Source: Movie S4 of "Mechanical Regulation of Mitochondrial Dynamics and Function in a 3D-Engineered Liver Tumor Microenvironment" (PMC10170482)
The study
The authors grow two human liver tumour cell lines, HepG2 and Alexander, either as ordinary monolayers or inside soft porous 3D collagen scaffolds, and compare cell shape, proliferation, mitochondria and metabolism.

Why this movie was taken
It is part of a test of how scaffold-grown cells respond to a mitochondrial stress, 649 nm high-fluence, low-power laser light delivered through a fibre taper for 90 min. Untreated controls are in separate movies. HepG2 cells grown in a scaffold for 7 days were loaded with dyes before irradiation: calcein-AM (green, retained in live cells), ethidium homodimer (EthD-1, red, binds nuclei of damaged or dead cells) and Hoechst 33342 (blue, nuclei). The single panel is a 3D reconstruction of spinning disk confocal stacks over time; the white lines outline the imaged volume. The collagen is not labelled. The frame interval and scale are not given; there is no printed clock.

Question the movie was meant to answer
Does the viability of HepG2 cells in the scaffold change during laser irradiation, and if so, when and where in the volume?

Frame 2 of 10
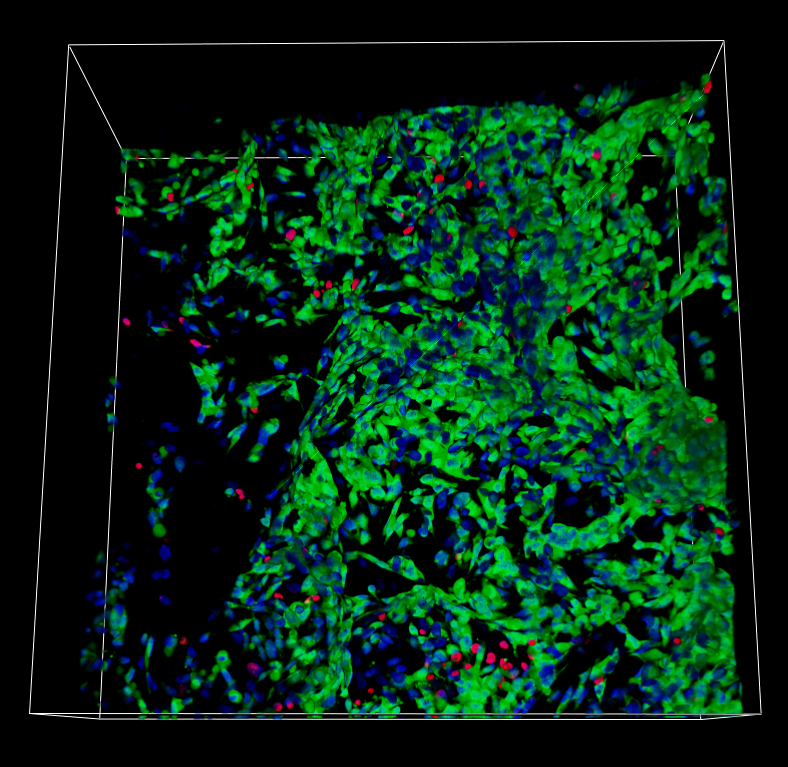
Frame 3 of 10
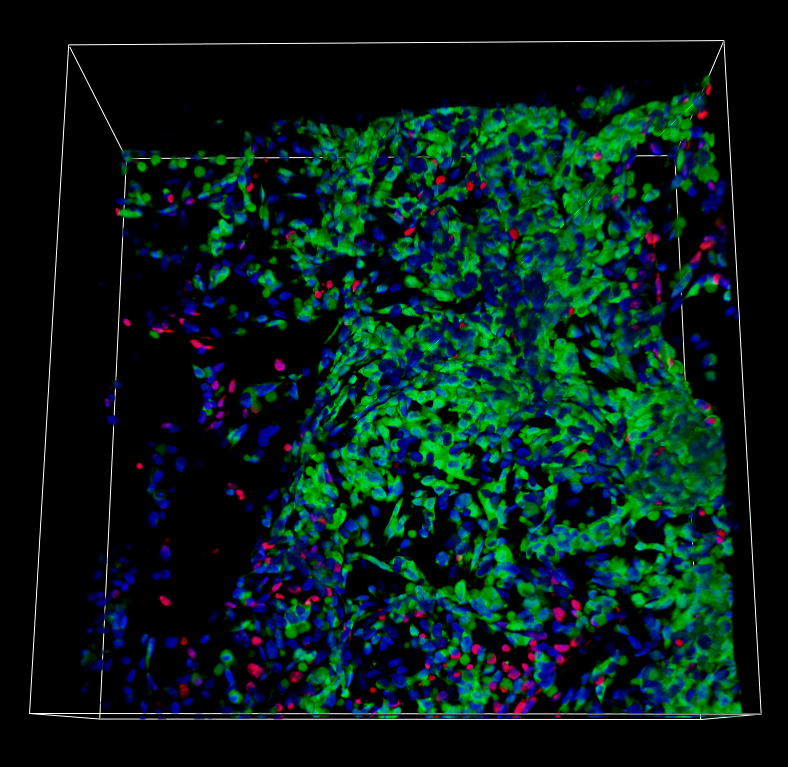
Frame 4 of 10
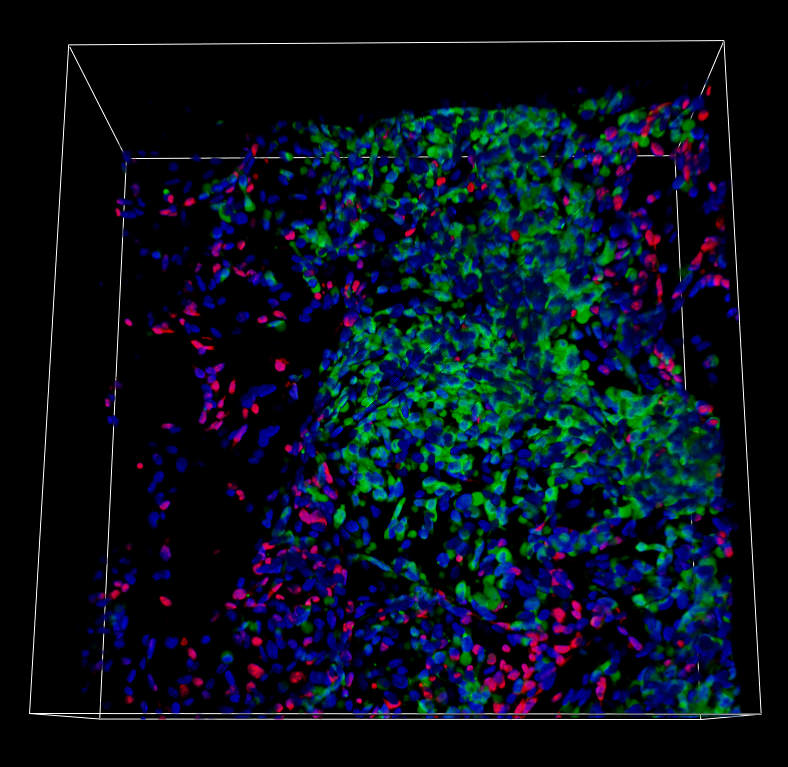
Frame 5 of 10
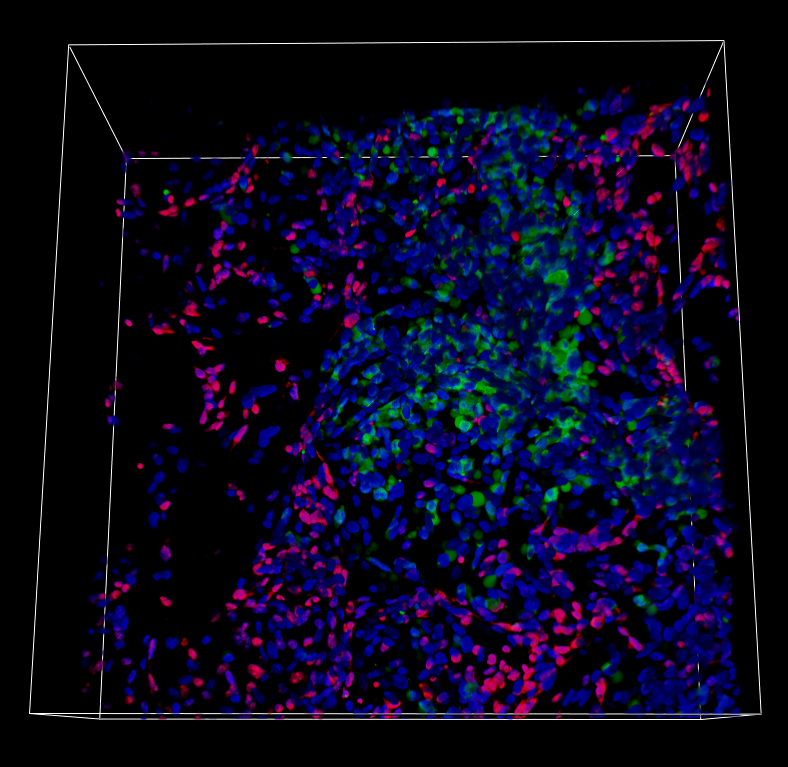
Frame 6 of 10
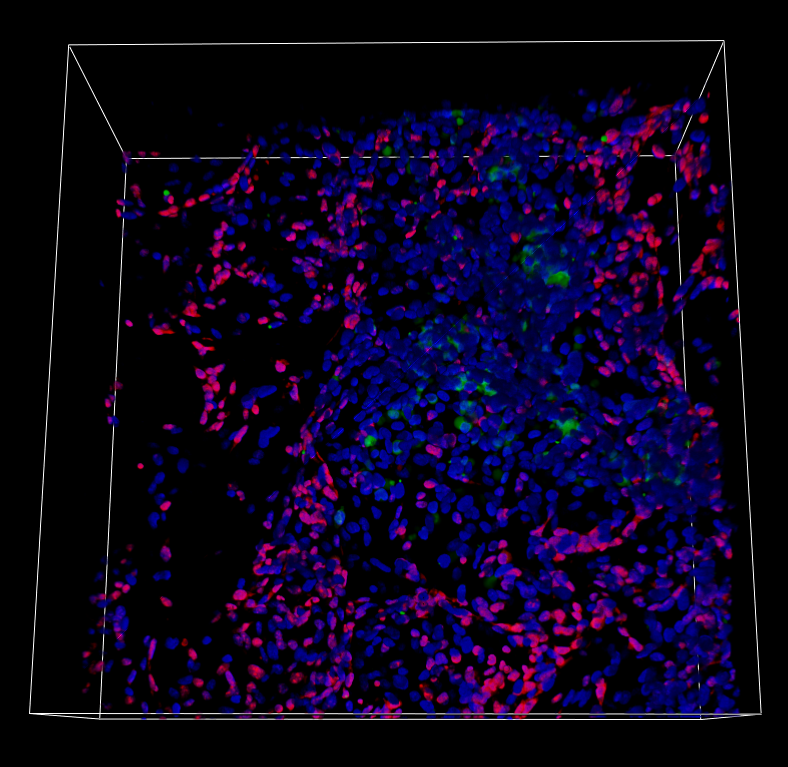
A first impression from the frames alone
Openly exposed cells stay calcein-empty but EthD-1-negative for several frames, while nearby cells go straight to EthD-1 binding. Frames: by frame 3 a thin row of pore-lining HepG2 cells has lost nearly all calcein, and many of these nuclei still exclude EthD-1 in frame 6. The stellate group on the same pore loses calcein at about the same time but is largely EthD-1-positive by frames 4-5. Known: calcein is smaller than EthD-1 and can also be exported, so calcein loss need not mean rupture. Inference: the row borders open space, so slow dye diffusion through packed tissue explains its delay poorly. The leaky state may last for different times in different cells, through size-limited pores, membrane repair or calcein export. This weakens the notes' alternative that the EthD-1 delay reflects dye access.

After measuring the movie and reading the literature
Some dying cells lose one dye first
In one movie of laser-treated liver tumour cells, about a third of the cells that lost the 'live' dye took up the 'dead' dye almost at once and about a third stayed nearly free of it for at least three more frames, including eight of twelve along an open pore; why they differ is untested.

Untested first: cell depth, distance to medium, raw red below the display floor, and every membrane mechanism. None can be recovered from this projection, and there is only one irradiated HepG2 movie.

A live/dead assay treats calcein loss and ethidium entry as one event. Here they come apart. Twelve calcein-loaded nuclei line the open pore. All are calcein-empty by frame 4, and 4 of 12 turn red; the other 8 still read 27 or less at the last frame. In the stellate group 13 of 14 are red by frame 6. So the first reader's contrast is real, but the row is mixed, and one stellate nucleus is silent.

Across the field, of 900 nuclei that emptied at frames 3-5, 309 turned red within one frame, 305 were nearly free of red three frames later, and 286 were intermediate. Delays span a range; two discrete classes are not proved. In the HepG2 control, 0 of 793 calcein-loaded nuclei emptied, so imaging alone is not the cause. In Alexander cells a few emptied without turning red with the laser (18 of 19) and without it (12 of 13), so that state is not specific to irradiation there.

Does this weaken dye access as the explanation? Only partly. In favour, 54 of 181 close pairs that emptied in the same frame have opposite fates, and 37 of 63 isolated nuclei are silent. Against, neighbours agree well above chance out to about 30 pixels, and only 7 of 30 sparse pairs disagree. A local factor such as light dose, collagen or dye supply therefore contributes, and I lowered my confidence in a purely cellular cause to about 0.55. The methods do not say whether ethidium stayed in the bath.

Fast cells lose calcein somewhat more suddenly, but this is weak in the dimmest and brightest cells. Most silent nuclei begin a slow ethidium rise near the end. I infer, without showing, a slow or size-limited leak, or calcein loss before any opening. Export, repair and calcein destruction by light remain open.

Figure 5E plots the same lag as a population mean, calcein halved by 40 minutes while ethidium has barely risen, and Figure 5D shows many blue-only nuclei at 90 minutes. The passages read do not discuss either. That death and DNA-dye entry are separate steps is known, for example from NINJ1 work. What is left as new is the per-cell spread and its neighbourhood pattern, in one movie.

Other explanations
1. Local dye access, local dose or collagen (0.3 as the main cause field-wide; about 0.15 for the row). For: fates cluster over about 30 px; only 7 of 30 sparse pairs disagree. Against: 54 of 181 same-frame close pairs disagree; row nuclei 9-11 px apart differ. Collagen around single cells is untested.
2. EthD-1 exhaustion (0.05-0.1). Methods give a 30 min load at 4 uM and do not say whether dye stayed in the bath. For: silent cells empty slightly later. Against: two row nuclei emptied at frame 2 stay silent while hundreds turn red later. Local competition is not excluded.
3. Display floor or blending (0.1 for the whole split). For: silent nuclei read exactly 0, so sub-threshold dye is possible. Against: fast neighbours gain 40-60 units in one frame under the same settings.
4. Calcein bleaching or photochemical loss before any membrane opening (0.2, as contributor; compatible with the main explanation). Against simple imaging bleaching: control mean green 40 to 32, versus 46 to 2 here, and 0 of 793 control nuclei emptied. Laser-made oxidants untested.
5. Misassigned calcein in projection (<0.1). Row nuclei lie on black; about 81% of silent nuclei read <1 green one frame after emptying.

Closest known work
Nearest opened: PMC10170482 (source). Same field and, in Fig 5E, the same lag as population means. New here: the per-cell delays, the partial disagreement between neighbours, and their clustering.
PMC10657445 (passages read): NINJ1-dependent membrane permeabilization follows metabolic death and is delayed by PEG4000 after MNNG and H2O2, in MEFs. Same idea that death and DNA-dye entry are separate steps; different stimulus and cells, and no calcein result in the passages read.
PMC5910485 (passages read): calcein, propidium and YO-PRO-1 enter electropermeabilized U-937 cells differently; entry, not loss.
PMC13017253 (passages read): calcein release and PI entry as alternative bulk or cytometric readouts of complement lysis.
PMC10987646 (opened, word search for calcein and SYTOX empty; abstract opening only): NINJ1 rupture in ferroptosis.
Abstracts only: PMC2939899 (red-light photosensitizers, membrane permeabilization), PMC12663178 and PMC13628624 (permeabilization of single bacteria).
No paper found with this per-cell split in laser-treated 3D liver cells; searches covered titles and abstracts and ran out.

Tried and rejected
The first segmentation missed the row because of a peak-finding option; an overlay exposed it and all nuclei were re-segmented; a check numbers are discarded. Crowding (AUC 0.53, p 0.17), nuclear area (0.53, p 0.15) and screen x, y (0.48, 0.51) do not separate fast from silent; starting calcein (0.60), Hoechst before emptying (0.40) and time of emptying (0.43) do so only weakly. In a joint fit the abruptness of calcein loss keeps a positive weight (0.41) but starting calcein weighs more (0.64), so the abruptness result is demoted to a hint. Independence between neighbours was tested and rejected: fates cluster. Drift, repeated frames and imaging bleaching do not explain the split.

